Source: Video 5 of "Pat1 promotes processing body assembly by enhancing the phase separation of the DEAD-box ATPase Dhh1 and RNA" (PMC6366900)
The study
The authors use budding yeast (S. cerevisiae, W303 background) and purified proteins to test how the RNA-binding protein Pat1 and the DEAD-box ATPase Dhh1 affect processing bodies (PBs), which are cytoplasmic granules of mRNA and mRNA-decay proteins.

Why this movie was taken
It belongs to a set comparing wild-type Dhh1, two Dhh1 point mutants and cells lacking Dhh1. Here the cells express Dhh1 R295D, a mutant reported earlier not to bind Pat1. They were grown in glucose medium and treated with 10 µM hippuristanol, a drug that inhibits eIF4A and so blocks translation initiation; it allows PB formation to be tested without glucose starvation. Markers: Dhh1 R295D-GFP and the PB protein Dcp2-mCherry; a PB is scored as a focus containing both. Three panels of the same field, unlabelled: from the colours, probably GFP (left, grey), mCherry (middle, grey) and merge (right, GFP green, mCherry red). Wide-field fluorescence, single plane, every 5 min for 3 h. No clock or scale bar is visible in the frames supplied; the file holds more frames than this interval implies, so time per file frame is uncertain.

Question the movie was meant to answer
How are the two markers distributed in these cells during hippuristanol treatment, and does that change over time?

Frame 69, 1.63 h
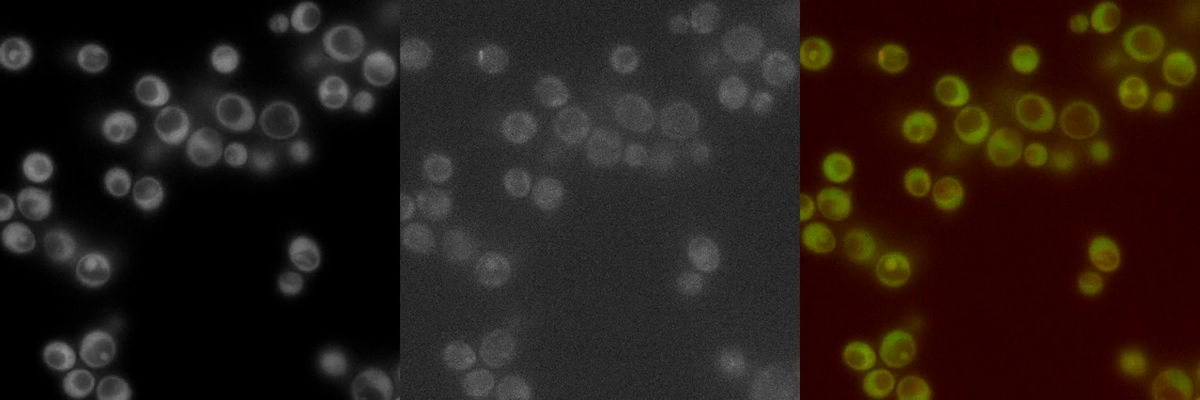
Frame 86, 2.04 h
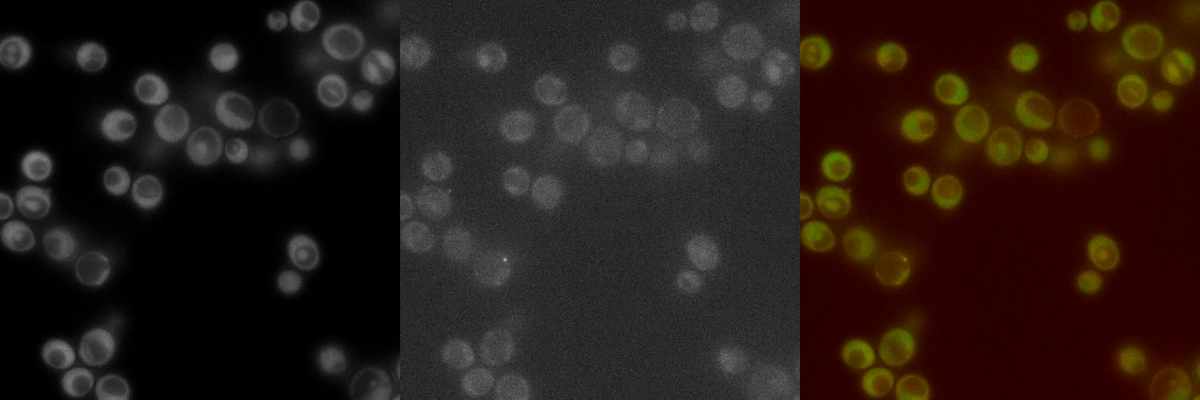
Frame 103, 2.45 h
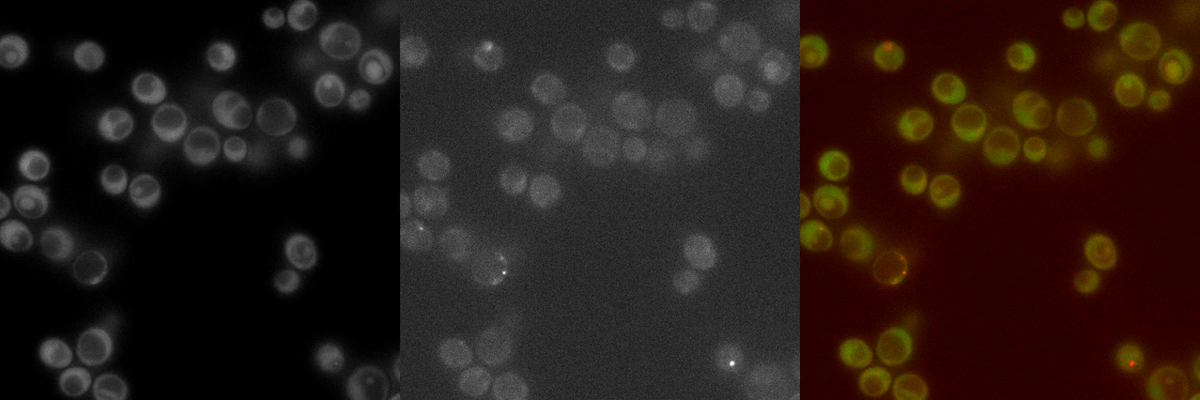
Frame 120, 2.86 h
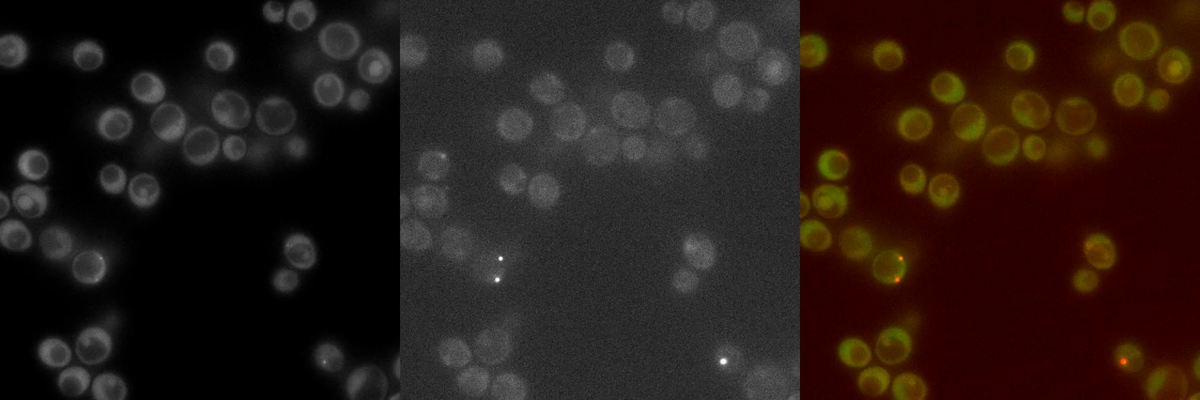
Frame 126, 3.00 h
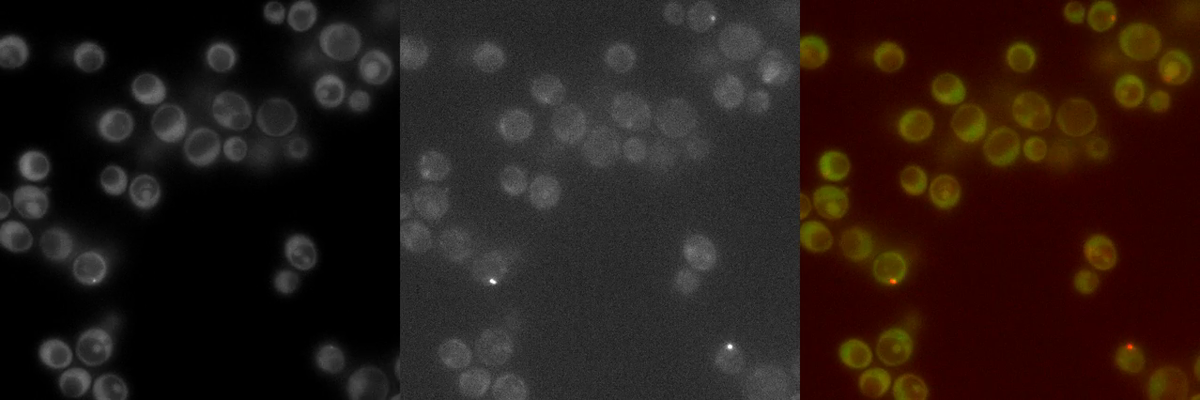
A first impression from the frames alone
Vacuole-filled cells lose Dhh1-GFP signal at the same time, reversibly, while the mCherry channel holds. Seen: at about 2.04 h two separated cells, both nearly filled by vacuole, turn dim in GFP in the same exposure, while their mCherry-channel signal persists and the merge shifts toward mCherry. One recovers by 2.14 h. The other stays dim until about 2.74 h, then brightens in one step with its rim pattern unchanged. The corner cell also looks dim from about 1.80-2.04 h, but it is cropped. Cells with smaller vacuoles do not do this. Established: GFP is quenched by acid more than mCherry is. Inference: a brief leak of vacuolar acid or a failure of proton pumping would hit cells with a thin cytoplasm and a huge vacuole hardest. Full recovery without new protein synthesis argues against leakage or degradation. The shared timing suggests a common trigger such as light dose, a change in the medium or a focus step, so a focus artefact must be excluded first.

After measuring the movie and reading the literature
Two yeast cells briefly lose green glow
In one movie of drug-treated yeast, 2 of 34 measured cells lost about a third of their green signal in the same exposure and each regained it in a single later step while the red signal barely changed; a brief acid pulse in the cell fluid would explain it, but pH was not measured.

No file here contains a pH sensor, a pH-insensitive green control or a z-stack, so the cause of this event cannot be tested. What can be measured is the dimming, and it is real in 2 of 34 segmented cells; 0 of 188 in Videos 1-4 show it.

The movie holds 30 true exposures repeated to 128 frames. At exposure 21 both cells dim in green. The upper cell falls to x0.69 and returns by x1.46-1.50 in the next exposure, rim and centre alike, with red at x0.99. The chain cell falls from 64 to 44, slides to 34, and six exposures after onset rises x1.75 in one step, with red x1.03 and its red dots unmoved. Neighbours stay steady. Those three steps are not what a focus or lamp change gives. The fourth, the chain cell's entry, is mixed: a pocket of cytoplasm left the plane and rim and centre fell unequally. Full recovery within one exposure under a translation block suggests that the protein stayed and its brightness changed.

Brief cytosolic acidification is the likeliest cause (about 55%), by inference. GFP is more acid-sensitive than mCherry, and abrupt pH falls in single yeast cells, with Dhh1-GFP foci, are published for nutrient exhaustion; acid-driven assembly reverses in minutes. Another reversible effect on GFP is not excluded.

Red Dcp2 dots appear in the chain cell as it dims, and faint ones in the upper cell that vanish after recovery. Most evidence speaks against a general link: 39 of 40 scored focus onsets in five movies show no GFP fall, the chain cell's dots outlast its dimming, and the upper cell shows a later red signal without dimming.

The first reader's wider claims are not supported. Vacuolar acid as source and vacuole size as cause were not tested, and other large vacuolated cells did not dim. The steady diffuse red is a weak control, since it fills the vacuole in an ade2-1 strain. The shared onset could be chance (about 1 in 24), and the recoveries are not synchronous. The corner cell is not a clean third case. Segmentation was imperfect in Videos 1 and 2, and the display-scaled video may overstate the ratios.

The source paper does not report it in the passages, Figure 3 or Figure 3 supplement 1. I rate it a real but rare event that would be a new setting for known pH behaviour, if a ratiometric sensor confirms it.

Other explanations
Another reversible change in GFP brightness (ion, redox or oxygen, photoswitching), 25%: not excluded by any measurement; photoswitching in 2 of 34 cells under the same light is unlikely.
Focus, plane change or cell roll, 8%: against, uniform scaling in rim, centre and wide ROI, red x0.99-1.03 and fixed dots in three of four steps. For, L's entry step (rim 0.79, centre 0.55, red 0.94). No z-stack to settle it.
Swelling or dilution, 5%: U's radial peak moves out about 1 px at dimming, which speaks for some shape change; the edge-radius fit was too noisy and crashed partway. Dilution alone should not lower whole-cell signal.
Leak, lysis or degradation, 3%: x1.5-1.75 recovery in one exposure under a translation block argues against.
Lamp, exposure, compression or splice, under 2%: would hit all cells; field mean 16.80 -> 16.25.
Common trigger versus chance: the same onset exposure in two cells has a chance of about 1 in 24; no trigger is shown, and recoveries are not synchronous (exposure 22 versus 27).

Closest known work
Nearest opened: PMC8594939, Jacquel 2021 (passages read). Same: yeast single cells, abrupt pH fall (12% of 466 cells to about 5.8 at the diauxic shift), Dhh1-GFP foci forming as pH falls and dissolving as it rises; divergence also seen in W303. Differs: nutrient exhaustion over hours, with a calibrated pH sensor. Left as new, if the cause is acid: a lapse of one to six exposures, self-reversing, with glucose present and eIF4A blocked, in 2 cells.
PMC4850707, Munder 2016 (passages read): imposed acidification assembles proteins and reverses in minutes; differs in being imposed by DNP or energy depletion.
PMC4811765 (abstract only): glucose starvation, pH drop and confinement.
PMC3506951 (abstract only): genome-wide cytosolic pH.
My searches returned no report of brief pH or GFP dips in hippuristanol-treated yeast; titles and abstracts only, open-access only.

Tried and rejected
Focus/lamp/splice: rejected for three of four steps by uniform scaling, steady red and steady neighbours; L's entry step remains mixed. 'GFP falls when dots form' as a rule: tested, 1 of 40 onsets, rejected. First census missed U through its threshold; the repeat recovers L and U as positive controls. Swelling by edge radius: too noisy, script crashed, so unresolved. Corner cell: not accepted as a third case. Vacuole fraction versus dimming: not measured. Video 6: no GFP. My first draft miscounted the onsets as 37 of 38; the a check output gives 39 of 40 without a GFP fall.

